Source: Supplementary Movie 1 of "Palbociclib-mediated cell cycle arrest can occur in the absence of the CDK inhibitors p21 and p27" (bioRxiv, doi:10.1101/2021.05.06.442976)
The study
The authors use live and fixed single-cell imaging of hTert-RPE1 cells (immortalised, non-transformed human cells) to ask how Palbociclib affects the cell cycle, and whether the CDK inhibitor proteins p21 and p27 play a part.

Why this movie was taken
It is example data from the first live-imaging experiment, in which an unsynchronised population was filmed after drug addition and single cells were followed by hand. The cells carry mRuby on endogenous PCNA, a DNA replication protein (single channel, shown in grey). The authors use mRuby-PCNA to work out cell cycle timing; they read loss of the signal as entry into G0/G1 arrest. Palbociclib is present from 00:00 (1 µM according to the methods). There is one field of view, with no untreated control panel. 20x objective, one image every 15 min; the printed clock (h:min) runs from 00:00 to 23:45. No scale bar is given.

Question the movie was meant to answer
How do cells at different cell cycle stages respond to Palbociclib over about a day?

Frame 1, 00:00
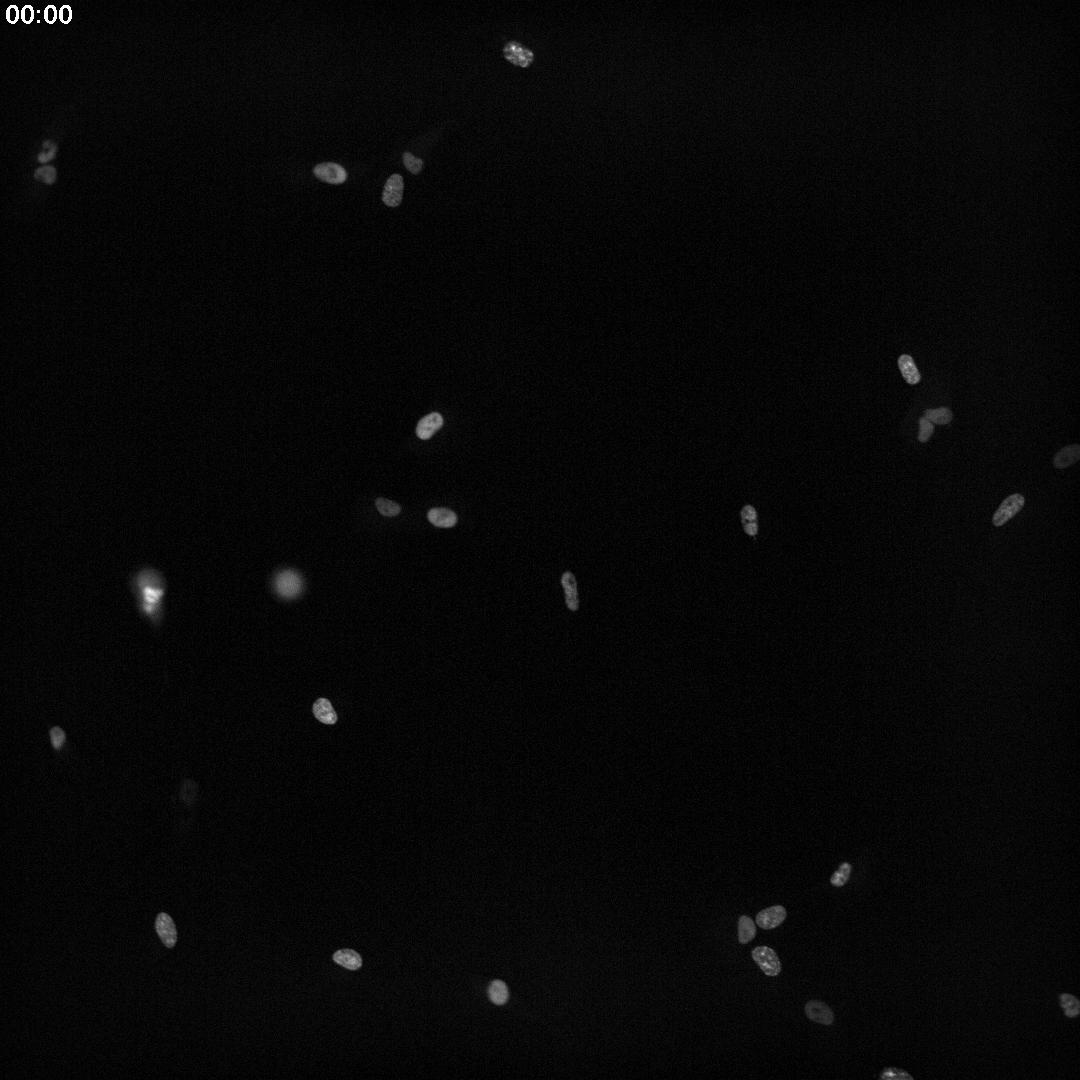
These are sparse, cycling RPE1 cells, caught just as Palbociclib reaches them. In a normal cycle, cyclin D bound to CDK4/6 begins phosphorylating Rb in G1; this frees E2F to switch on S-phase genes, PCNA among them, and CDK2 then carries the cell past its need for CDK4/6. PCNA clamps the polymerase to DNA, so mRuby-PCNA gathers into foci during replication, lies evenly through the nucleus in G1 and G2, and fades when a cell leaves the cycle. Palbociclib should therefore stop cells that have not yet committed, while those in S or G2 should finish and divide, leaving their daughters to meet the block.

The population is clearly unsynchronised. A few nuclei, such as the one near the top edge and one in the lower-right cluster, carry bright puncta, so they are probably in S phase. Others are bright and more even, perhaps G2. Close pairs of small, dim nuclei look like recent sisters in early G1. A round, diffuse cell may be in mitosis, though it could simply be out of focus. One nucleus is already almost PCNA-negative; the drug has had no time to cause that, so this cell had probably become quiescent spontaneously, as some RPE1 cells do through p21.

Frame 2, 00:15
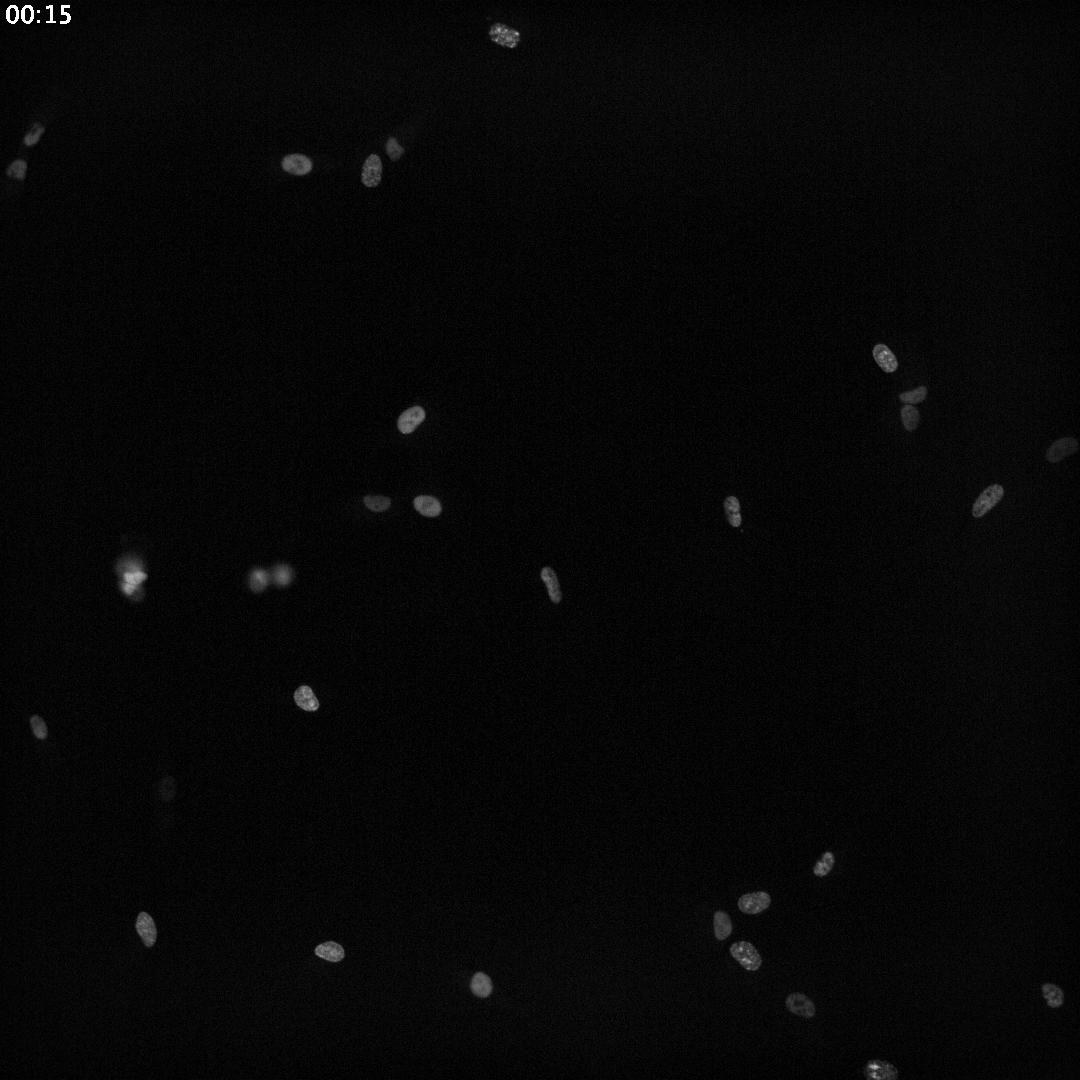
A cell that was already in mitosis when Palbociclib arrived has now divided. The round, diffuse cell at left has become two touching round bodies within 15 minutes, which settles the earlier doubt: it was mitotic. Its PCNA looked diffuse probably because the nuclear envelope had broken down and let the protein spread through the cytoplasm, in a rounded cell sitting above the focal plane. The drug would not be expected to block this step, since CDK1–cyclin B drives mitotic entry and the anaphase-promoting complex drives exit. The two daughters are born into the drug, so they will test whether new G1 cells can commit without CDK4/6.

The small sisters near the upper-left edge have moved apart, fitting recently divided cells that are respreading and migrating. The probable S-phase nuclei keep their PCNA foci, so replication seems to continue. No nucleus convincingly loses PCNA, as expected so early.

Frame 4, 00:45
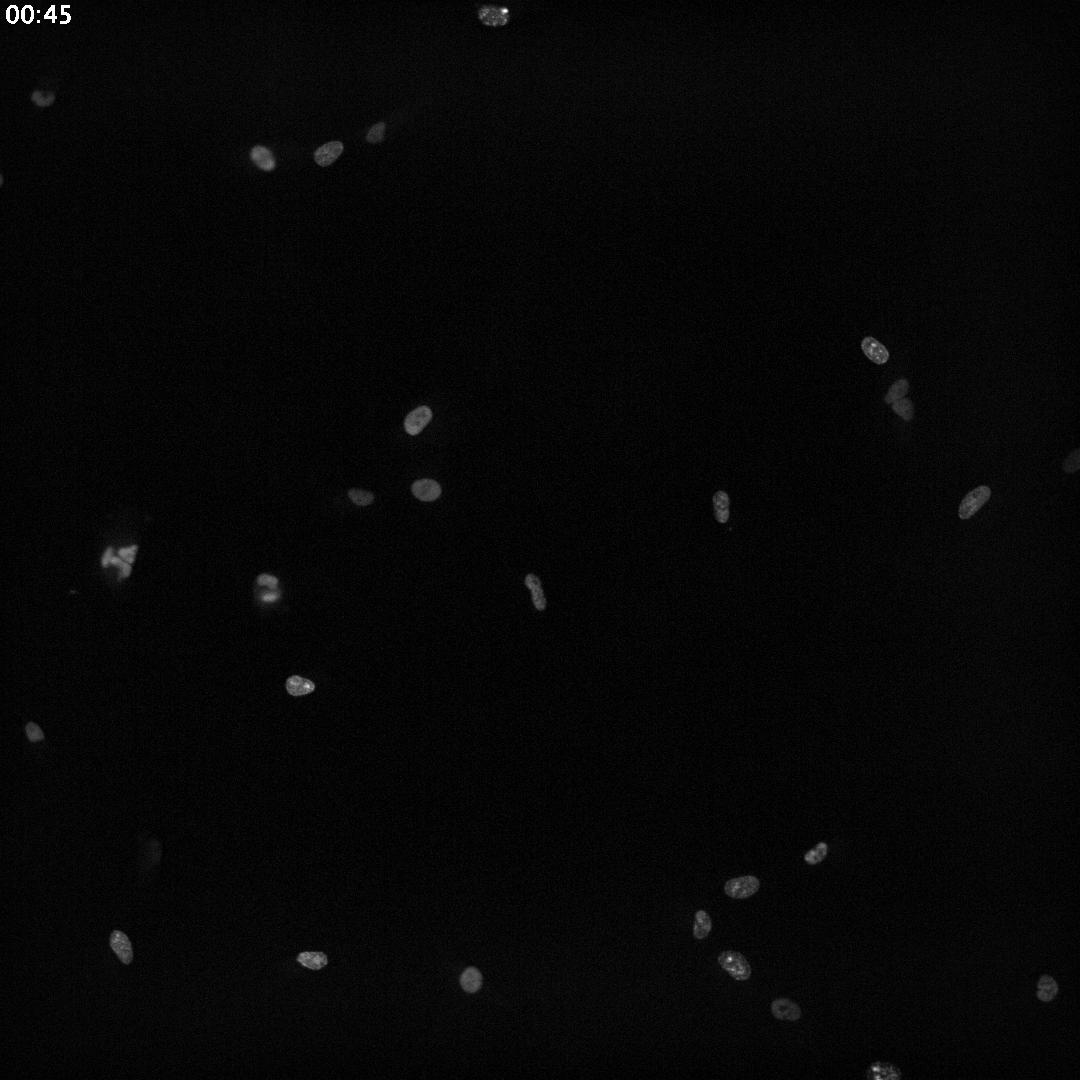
The newborn G1 cells are rebuilding their nuclei in the presence of Palbociclib. The pair born around 00:15 now shows two compact, sharper-edged PCNA bodies instead of soft round ones. The daughters have probably re-formed nuclear envelopes and re-imported PCNA, while flattening brings them back into focus. Mitotic exit is therefore running normally so far; the drug's test comes later, in G1.

The bright body at far left has resolved into at least three angular lobes. These could be crowded daughter nuclei or one misshapen, multilobed nucleus after a faulty division; a dying cell is also possible. Since it was already clumped at 00:15, the drug is an unlikely cause.

Replication probably continues: the nucleus below the new daughters now has a prominent focus, and the top-edge nucleus has fewer, larger ones, hinting at later S phase, though focus could contribute. The nearly PCNA-negative cell still migrates, so it is quiescent but alive. No other cell clearly loses PCNA.

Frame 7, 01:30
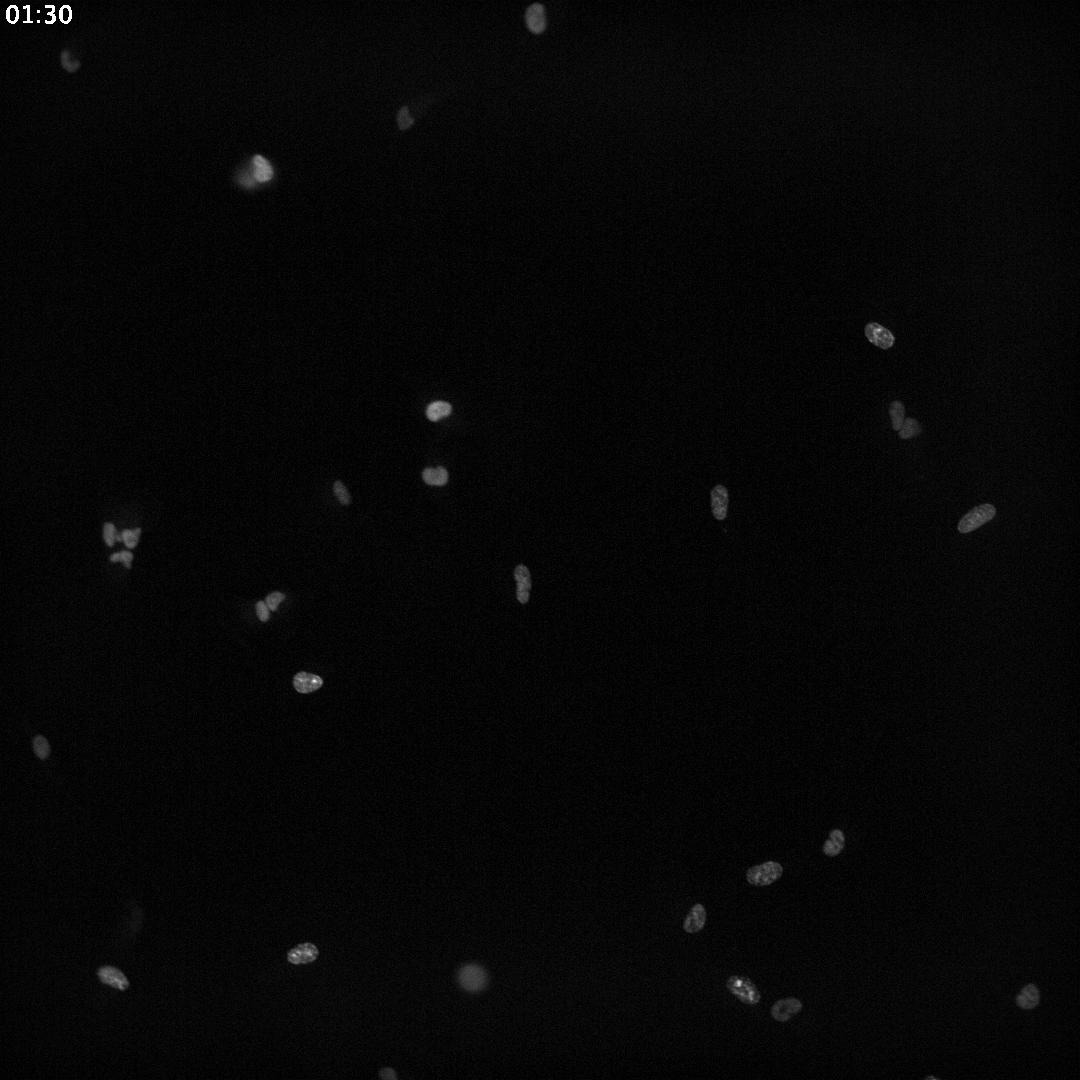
Cells already past their need for CDK4/6 keep advancing despite Palbociclib. Two evenly labelled cells, probably in G2 at the start, have entered mitosis: one near the upper left turned diffuse by 01:00, and one at the bottom drew into a compact nucleus before turning into a soft round body by 01:30. In both, nuclear envelope breakdown has probably released PCNA into a rounding cell. The sharp nucleus against the first is a neighbour that migrated up to it, not a daughter.

The top-edge cell has lost its foci and now carries even PCNA, so it has probably finished replication and entered G2, supporting the earlier late-S reading. Two central nuclei are contracting and indenting, perhaps before mitosis.

The newborn daughters now have clearly separate nuclei. The far-left cluster has opened into about three bodies without further breakup, favouring abnormal or crowded nuclei over death. No nucleus convincingly loses PCNA, so arrest is not yet readable.

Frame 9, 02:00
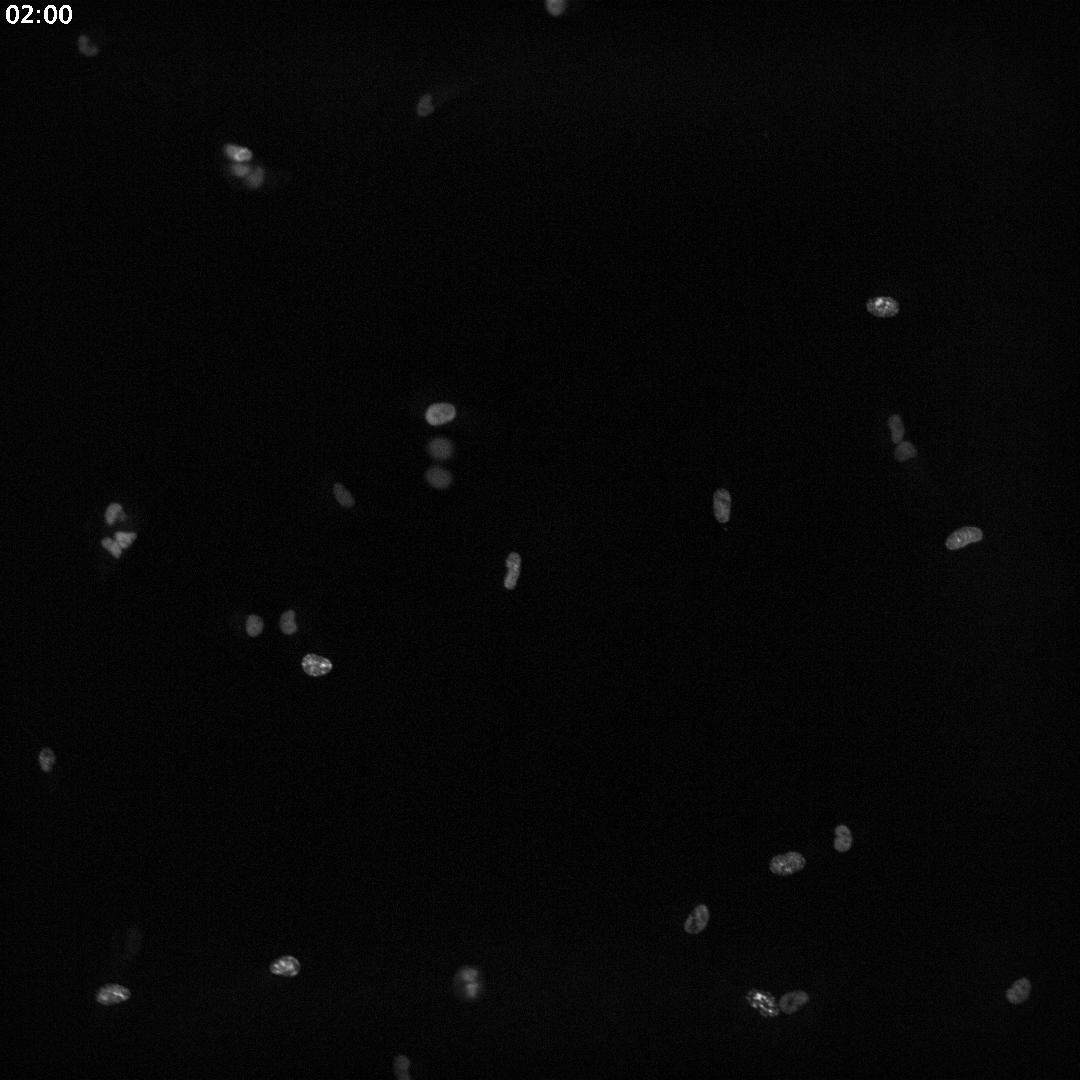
Three cells have now divided in the presence of Palbociclib, so cells past their need for CDK4/6 are completing mitosis as expected. The cell at the bottom had split by 01:45, and by 02:00 its daughters show brighter cores within a haze, probably because PCNA is being re-imported into re-forming nuclei. The mitotic cell at upper left now appears as two dimmer bodies beside its sharp, bright neighbour. The lower of the two central cells still had a nucleus at 01:30, went diffuse by 01:45 and is two soft round daughters by 02:00, so its CDK1 activation and anaphase run at about normal speed. Its upper partner has relaxed into a smooth, bright, even oval, so it is probably still in G2; its earlier indentation has not led straight into mitosis, but it may yet follow its neighbour.

The sisters born around 00:15 have moved apart and look slightly dimmer, which flattening could explain; it is too early to call PCNA loss. Several S-phase nuclei keep strong foci, most clearly in the lower-right pair, so replication seems to continue.

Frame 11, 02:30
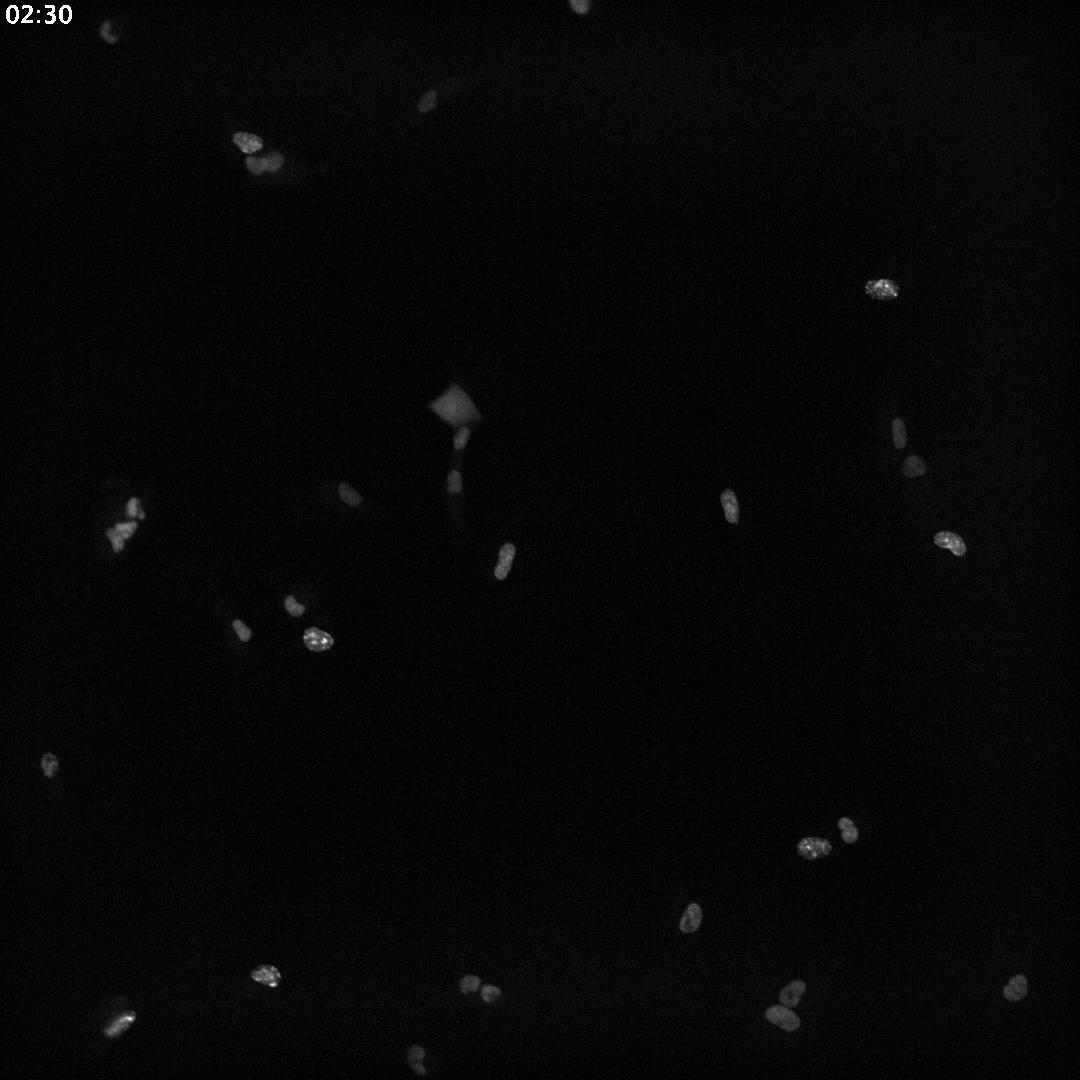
Cells beyond the Palbociclib-sensitive point pass two more transitions in this interval. In the lower-right pair, the strongly punctate nucleus loses its foci over 30 minutes and becomes evenly labelled, so PCNA has probably unloaded from DNA as replication finished and the cell entered G2.

The upper central cell still has a nucleus at 02:15, but by 02:30 its PCNA fills a polygonal cell body. Its nuclear envelope has probably just broken down under CDK1–cyclin B, before the cell has rounded up. Its indentation at 01:30 therefore came about an hour before mitosis.

The two newest daughters below it now show compact, elongated nuclei with faint cytoplasmic tails, so they are re-importing PCNA and respreading. The bottom pair has also separated and lost most of its haze.

The nucleus beside the 00:15 sisters carries several bright foci, suggesting mid to late S. The G1 daughters keep PCNA, so arrest remains unreadable.

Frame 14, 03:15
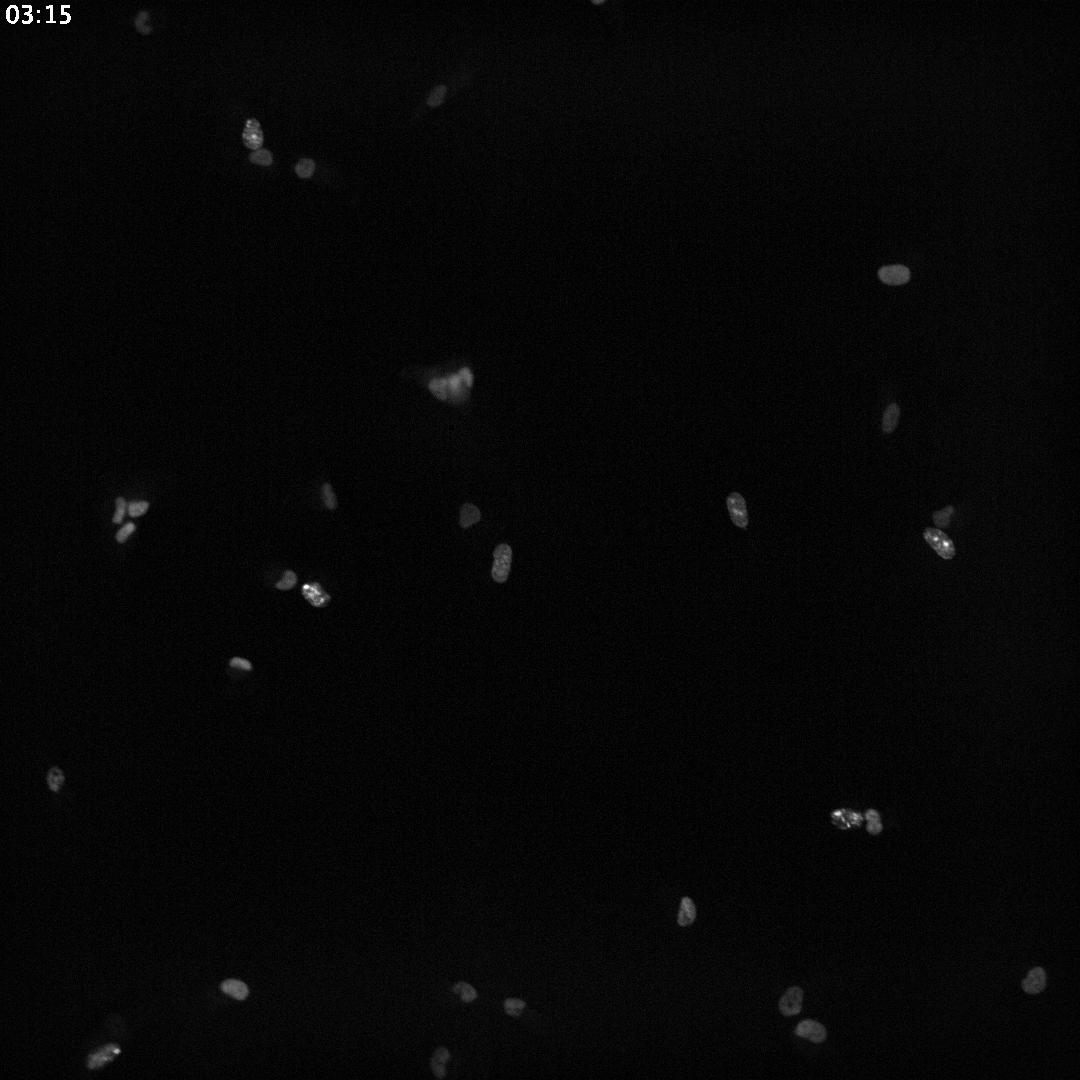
Replication and mitosis both keep running to completion after three hours in Palbociclib. Two more cells have probably finished S phase: the punctate nucleus at upper right loses its foci by about 03:00, and the one at lower left by 03:15, leaving even PCNA as clamps come off fully copied DNA. The punctate nucleus at lower right now has fewer, larger foci, as expected when replication moves into late-copied heterochromatin.

The upper central cell rounds up by 02:45, and by 03:15 its place holds about three crowded lobes in a haze. These are probably its two new daughters plus one daughter of the earlier division that stayed against it, so mitosis took roughly 45 minutes. That daughter's sister has moved away and has a broader, dimmer nucleus, which flattening could explain.

The far-left cluster has opened into about three sharp-edged, angular nuclei that stay intact, which argues further against death. The G1 daughters still retain PCNA, so arrest remains unreadable.

